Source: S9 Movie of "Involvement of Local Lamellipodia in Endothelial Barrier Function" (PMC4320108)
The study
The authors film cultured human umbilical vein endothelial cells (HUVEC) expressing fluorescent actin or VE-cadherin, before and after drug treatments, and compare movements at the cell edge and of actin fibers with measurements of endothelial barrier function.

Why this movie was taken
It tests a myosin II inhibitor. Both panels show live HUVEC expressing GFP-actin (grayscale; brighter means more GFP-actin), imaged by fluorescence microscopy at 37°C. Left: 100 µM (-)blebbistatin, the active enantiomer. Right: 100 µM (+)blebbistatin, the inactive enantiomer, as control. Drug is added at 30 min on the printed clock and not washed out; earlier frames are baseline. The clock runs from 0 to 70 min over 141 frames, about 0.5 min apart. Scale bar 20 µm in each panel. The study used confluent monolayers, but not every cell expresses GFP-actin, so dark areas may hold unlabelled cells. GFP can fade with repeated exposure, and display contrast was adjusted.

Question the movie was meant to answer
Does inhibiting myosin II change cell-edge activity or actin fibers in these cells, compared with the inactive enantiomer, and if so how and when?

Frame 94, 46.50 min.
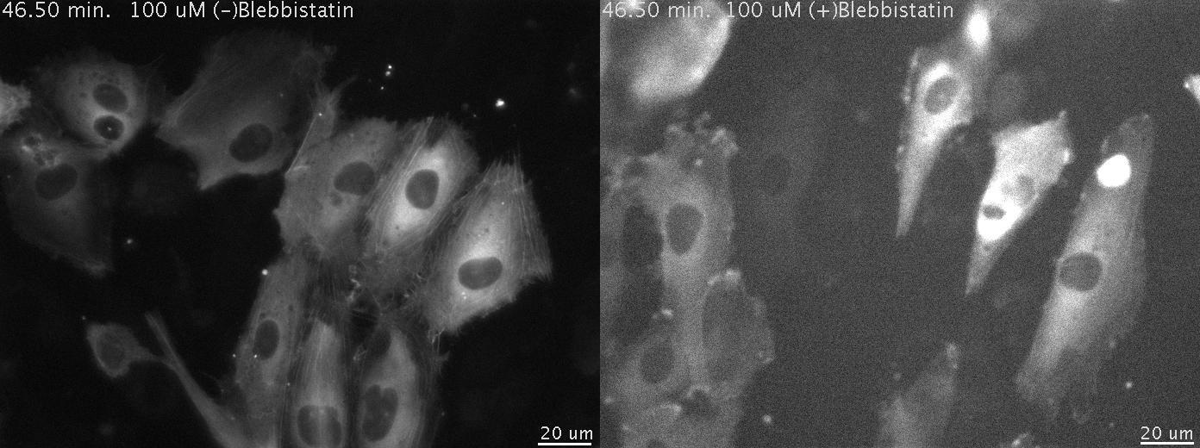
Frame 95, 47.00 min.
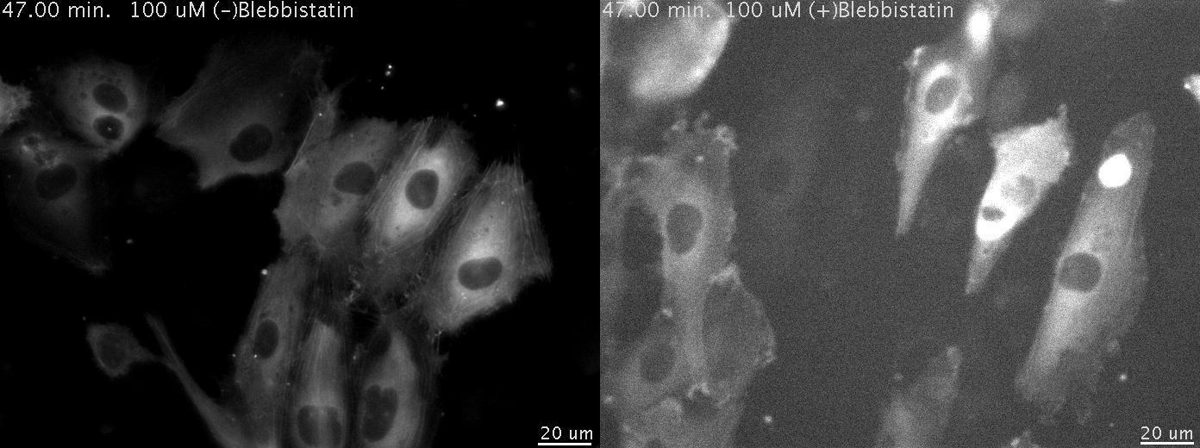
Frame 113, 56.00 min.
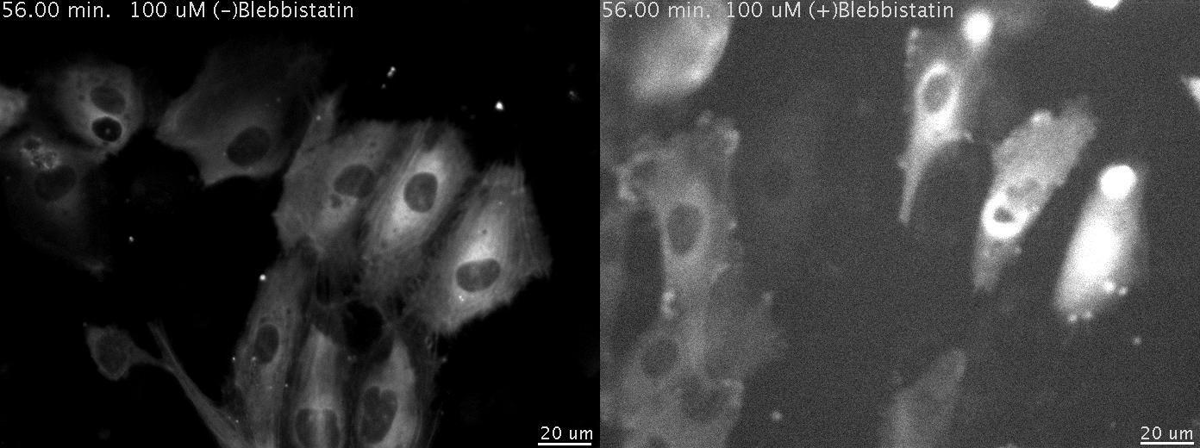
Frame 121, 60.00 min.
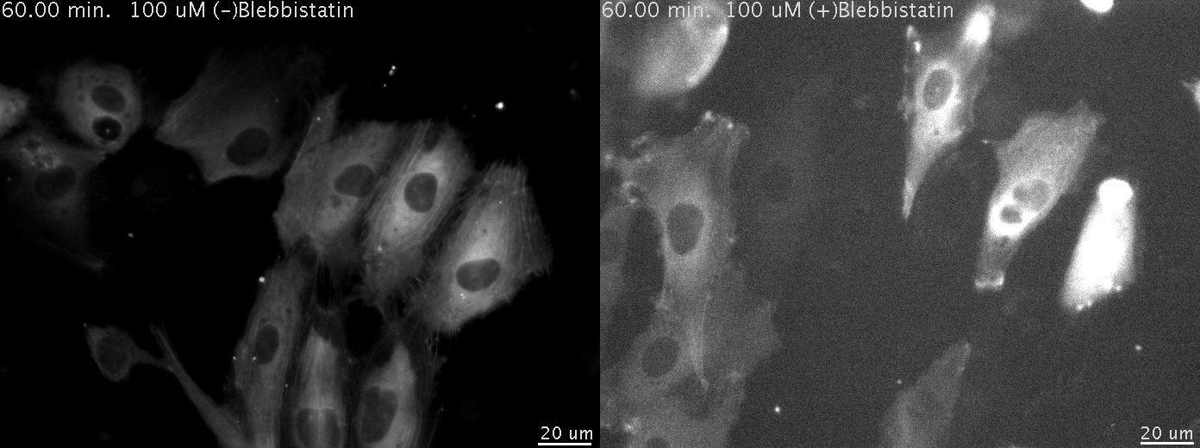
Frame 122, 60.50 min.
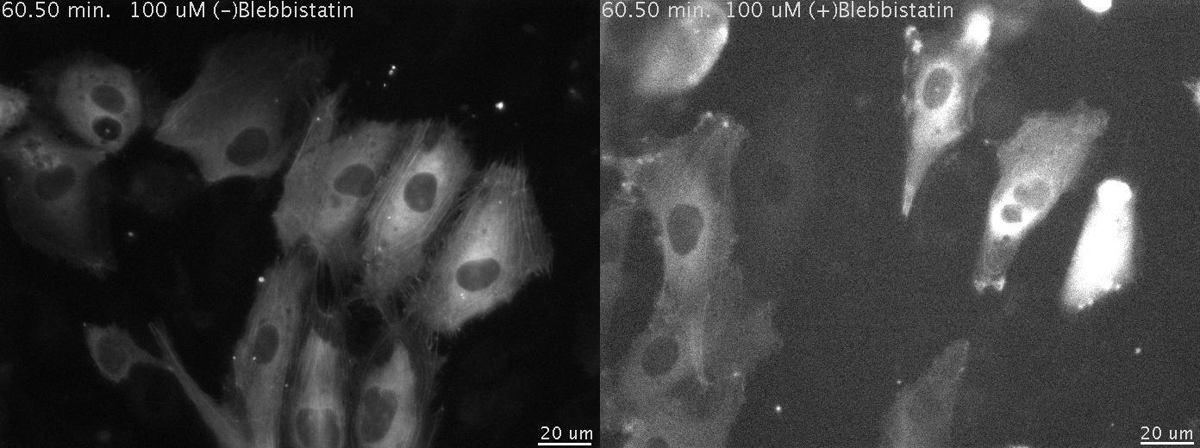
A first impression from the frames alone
Junction opens at the former ruffling hot spot after its ruffles fade, and fine threads outlast the opening. Seen: this contact had the strongest repeated actin ruffles before drug. They persist in remnants to about 42 min and fade, and by 46 min a dark space opens there and enlarges without being re-covered. Other borders in the same group stay closed longer. Nuclei barely move while it grows, so thin edges withdraw rather than whole cells separating. Known: junctional lamellipodia can renew endothelial contacts. Inference: the liveliest contact may be the weakest, kept closed by constant actin repair, so it fails first when repair stops. This would be a different route to barrier loss from excess contraction.

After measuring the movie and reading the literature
A cell contact opens after its ruffles stop
In one group of blood-vessel cells given a myosin blocker, edge ruffling along one border faded and three joined openings appeared there, where a neighbouring cell had already been pulling away before the drug; what caused the opening was not tested.

The first reader saw the liveliest contact in the (-)blebbistatin group become a hole, and proposed that the liveliest contact is the weakest. The first part holds for one seam in one movie. The second is not shown as a rule.

What cannot be tested comes first. There is no membrane or VE-cadherin label, no second blebbistatin field, and the inactive-drug panel shows mostly isolated labelled cells. Cause, and whether the hole is free of cell, stay open.

What is seen: the seam between upper and lower cells was the most active contact before drug. Its activity sank to that of quiet cytoplasm by 45-50 min. Three of three openings along it darkened after or during that fall, gap1 from 42-45 min and two others from about 48 min. They later merge, so they are not independent. The main opening reached 617 um2 at 68 min, crossed by threads. Black-level drops at 46-47 min exaggerate its suddenness, but it survives correction. A dim patch already lay there before drug.

The lower-middle cell was leaving beforehand: its nucleus moved 10.6 um from the upper-left nucleus before drug and 4.8 um after. Ruffles travelled with this moving seam.

Several measurements speak against activity as a predictor. Among ten borders, rho is 0.42 (p = 0.22); three of four hot segments opened and one did not, while two of six quieter borders opened. Raw activity hardly predicts final dark pixels, and gap sites in 0 of 3 other movies were hot. At matched brightness, activity does track later signal loss (rho 0.30-0.36 in four of five bins, 0.01 in the dimmest), partly because ruffle actin itself vanishes. I withdraw my earlier claim that dimness predicts the gap: without drug, dimness predicts later dimness equally well (AUC 0.93-0.94).

My reading, at about 45%, is that ruffling covered a contact between diverging cells and its loss let ordinary retreat open it. Loss of tension or adhesion (about 30%), retreat alone (15%) and toxicity (10%) remain.

The source paper reports lost protrusions, a barrier fall and some retraction, not this site or the earlier retreat. Gap/lamellipodia cycling, and larger lamellipodia at the poles of elongated cells, are already described. This is a single further example; the pre-drug retreat is the useful addition.

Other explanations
1. Direct loss of tension or adhesion under blebbistatin, with ruffle loss in parallel: about 30%. Same timing, retraction threads fit; not separable here.
2. Retreat alone would have opened the seam: about 15%. For: pre-drug separation and dim triangle. Against: covered for 30 min while separation was fastest.
3. Drug toxicity, precipitate or light damage: about 10%, untested. A control-panel cell rounds up around 49-58 min, so damage is not confined to the active drug.
4. Display artefact as sole cause: rejected.
5. Unlabelled cell in the hole: not excluded; late signal 0.02-0.03 lies within that of the outside dark areas (-0.001 to 0.045). It affects what the hole is, under any cause.
6. Strong claim that the liveliest contact is the weakest and fails first: not supported as a rule.

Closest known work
Nearest is PMC12454053 (opened in passages): shape change dilutes VE-cadherin, gaps form and lamellipodia (JAIL) restore contact, in gap/JAIL cycles. Differs: TNF-alpha, no myosin-inhibitor gap in passages read ('blebbistatin' search returned none).
PMC7815704 (opened in passages): low local VE-cadherin triggers JAIL that close gaps and weak areas; already states that active sites are weak sites under repair.
PMC5738342 (opened in passages): elongated HUVEC form larger JAIL, 3.5 times larger at cell poles; gaps between leader cells are closed by JAIL. This fits end-to-end contacts being liveliest.
PMC4320108 (source, opened): lamellipodia loss, some retraction, barrier fall.
PMC6119192: abstract only. PMC3890345: not available.
Left as new: one filmed seam where partner retreat precedes the drug and openings follow ruffle loss under myosin inhibition.

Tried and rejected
Dimness as predictor (AUC 0.83-0.93): withdrawn, circular by the drug-free control of 0.93-0.94. Activity divided by brightness (AUC 0.66-0.94): contains the same circular term. Raw activity as pixel predictor: mostly 0.42-0.62. First-gap pixels are hardly nearer the hottest 5% than any other (median 10.6 against 11.4 um). Border predictor: rho 0.42, p = 0.22, n = 10 hand-drawn, non-independent. Display artefact and drift as sole cause: rejected. Reconstructed background for clipped frames, jumping edge traces and two of three front traces: not used.

